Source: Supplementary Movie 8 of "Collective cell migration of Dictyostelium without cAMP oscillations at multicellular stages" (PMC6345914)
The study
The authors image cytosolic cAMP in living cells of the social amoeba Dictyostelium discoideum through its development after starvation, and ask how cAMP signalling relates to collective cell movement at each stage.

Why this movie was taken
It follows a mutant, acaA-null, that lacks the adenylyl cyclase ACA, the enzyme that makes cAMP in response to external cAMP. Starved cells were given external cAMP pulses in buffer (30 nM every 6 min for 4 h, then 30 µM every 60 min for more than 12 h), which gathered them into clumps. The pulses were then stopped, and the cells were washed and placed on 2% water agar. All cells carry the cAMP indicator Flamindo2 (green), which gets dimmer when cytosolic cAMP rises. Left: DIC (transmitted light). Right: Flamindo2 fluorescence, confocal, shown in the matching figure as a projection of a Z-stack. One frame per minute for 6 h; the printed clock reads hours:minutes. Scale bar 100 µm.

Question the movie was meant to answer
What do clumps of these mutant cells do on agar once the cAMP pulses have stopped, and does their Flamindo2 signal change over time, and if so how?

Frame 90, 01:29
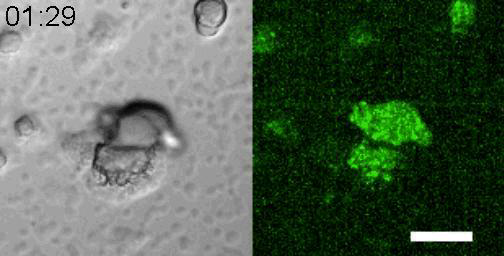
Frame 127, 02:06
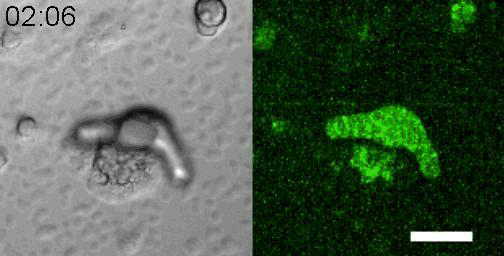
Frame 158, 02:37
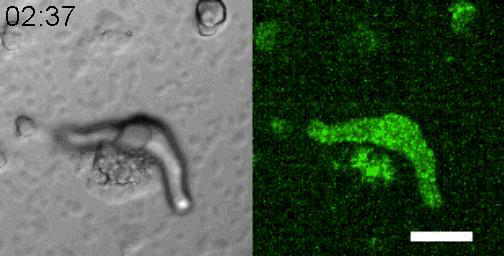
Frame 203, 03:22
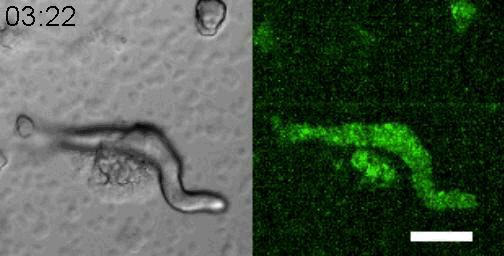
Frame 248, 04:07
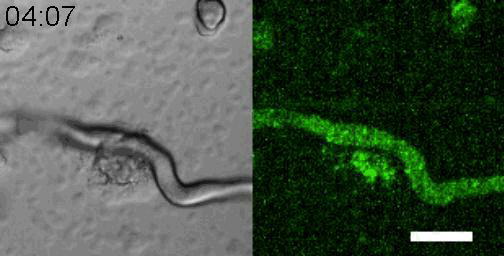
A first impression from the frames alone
A bipolar, slug-like cord extends at both ends for over two hours, with neither end becoming the tail. The frames show both ends lengthening in opposite directions while the centre narrows in place; neither arm is pulled in as a rear before the cord breaks. Wild-type aggregates normally settle on one dominant tip, and tip dominance has been linked to cAMP signalling (established knowledge). I infer that ACA may be dispensable for making an extending finger but needed for one tip to suppress another. One end may instead be a raised, passive finger, and a large or irregular wild-type clump might also do this.

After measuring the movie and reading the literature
One mutant clump pulls apart into two fingers
In one filmed clump of slime-mould cells lacking their main cAMP-making enzyme, two fingers grew in opposite directions for about two hours, with bright patches inside moving outward in both, until the bridge between them broke; whether the missing enzyme was the cause is untested.

The causal tests could not be run: there is one acaA-null clump on agar, no matched wild-type clump and no prestalk marker. What follows describes 1 of 1 clump.

A Dictyostelium slug normally has one tip and a tail. The first reader saw this clump extend at both ends for over two hours, with neither end becoming the tail. That is in the pixels. From about frame 90 two fingers leave opposite sides of a dome; by frame 222 the left tip has gone about 145 µm and the right about 200 µm, and both then leave the view. Inside, bright patches run outward in both arms between frames 120 and 240: -0.78 ± 0.19 µm/min on the left and +0.86 ± 0.21 on the right, outward in 12 of 12 ten-minute blocks on each side. The dome averages -0.03, as does a stationary clump; a second method agrees. The dome's projected area halves while the arms grow 4.5-fold and 3.1-fold. The cord parts near frame 262, and only then is a rear drawn in behind the right slug. Surroundings are still to under half a pixel in frames 90-240.

The left arm is the weaker half. It blurs from about frame 150, its tip then reads slow or even backward (up to 23 µm), its area dips once, and its signal fades inward after frame 248. Lifting out of focus fits the blurred shadow, but retraction or a finger squeezed out by the dome is not excluded. The outward patches weaken the passive-finger reading without removing it.

The cause is untested. That ACA is not needed to make a finger is the paper's own point. That ACA lets one tip suppress another is plausible: caffeine gives multiple tips with lower AcaA mRNA (PMC3488011). Yet mounds with low acaA arrest in another mutant, and activating cyclase there gives extra tips (PMC12711200). This clump was irregular, already lobed and long pulsed in buffer, which is at least as likely a cause. Wild-type mounds in Movies 4 and 9 gave 0 of 2 bipolar, but they were unmatched and followed for only about 75 minutes.

The paper prints both arms in Fig. 5b and says only that clumps elongate and form slugs. Five searches of open papers found no two-ended acaA-null slug; older work on tip dominance was not accessible. What is left as new is one example. Counting ends in many matched acaA-null and wild-type clumps with a prestalk marker would decide.

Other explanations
As descriptions of this clump: (1) the left end is a raised passive finger or is squeezed out by dome contraction, about 25%. For: out of focus from about frame 150, noisy late tip, left signal fading inward after 248. Against: outward patches at a speed similar to the right arm's, 4.5-fold area gain, leftward patches until about frame 275, after the cord parts. Passive extrusion also carries cells outward, so direction alone cannot exclude it. (2) Drift, focus, bleaching or splicing, under 3% for frames 90-240: the stationary clump reads -0.03 ± 0.06 µm/min.
As causes, if there are two active ends: (1) clump history and shape regardless of ACA, about 50%. For: it was irregular and already two-lobed before frame 60, and pulsed cells merge into clumps in buffer. Against: both arms leave the same upper lobe, not one per lobe. (2) Loss of ACA, about 25%. (3) Long cAMP pre-treatment or mixed causes, about 25%; no evidence either way.

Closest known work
Nearest opened: PMC3488011 (passages): caffeine gives multiple tips in slugs, AcaA mRNA down 9.5-fold and Pde4 39.5-fold, explained by weakened relay and gradient. Same: less ACA/relay goes with more than one tip. Differs: drug, already formed slugs. Left as new: one example in a pulsed acaA-null clump of two opposed ends with outward movement inside both, ending in separation.
PMC6478855 (opened, passages): cAMP waves start at slug tips; argues, from a temperature-sensitive ACA mutant, that ACA matters. No tip count in the passages read.
PMC4739590 (opened, passages): acaA-null cells with acaA restored; the tip-active promoter restores structures best. No bipolar slugs in the passages read.
PMC12711200 (opened, passages): low acaA in adgf-null mounds that arrest; a cyclase activator gives multiple tips. Runs against 'less ACA, more tips'.
PMC6345914 (source, opened): cites earlier work (its ref. 32) that pulsed acaA-null cells form multicellular bodies; that paper was not found in the open set.
Abstracts only: PMC2726288 (stlB-null slugs break up), PMC3783435. Title only: Wang & Schaap 1985 on tip dominance and cAMP-relay efficiency, which may pre-empt the idea.

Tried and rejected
Whole-cord mask merged with the loose pile and a small clump, so its tip positions were dropped. The fixed path fails after frame 248 as the cord drifts off it; a band measure replaced it on the left. Brightness as cell number was rejected: depth projection, display scaling, bright early frames. The slug entering at upper left at frames 306-324 may be the left product; identity not shown. Movies 2 and 10 were opened as controls but do not show the start of elongation.

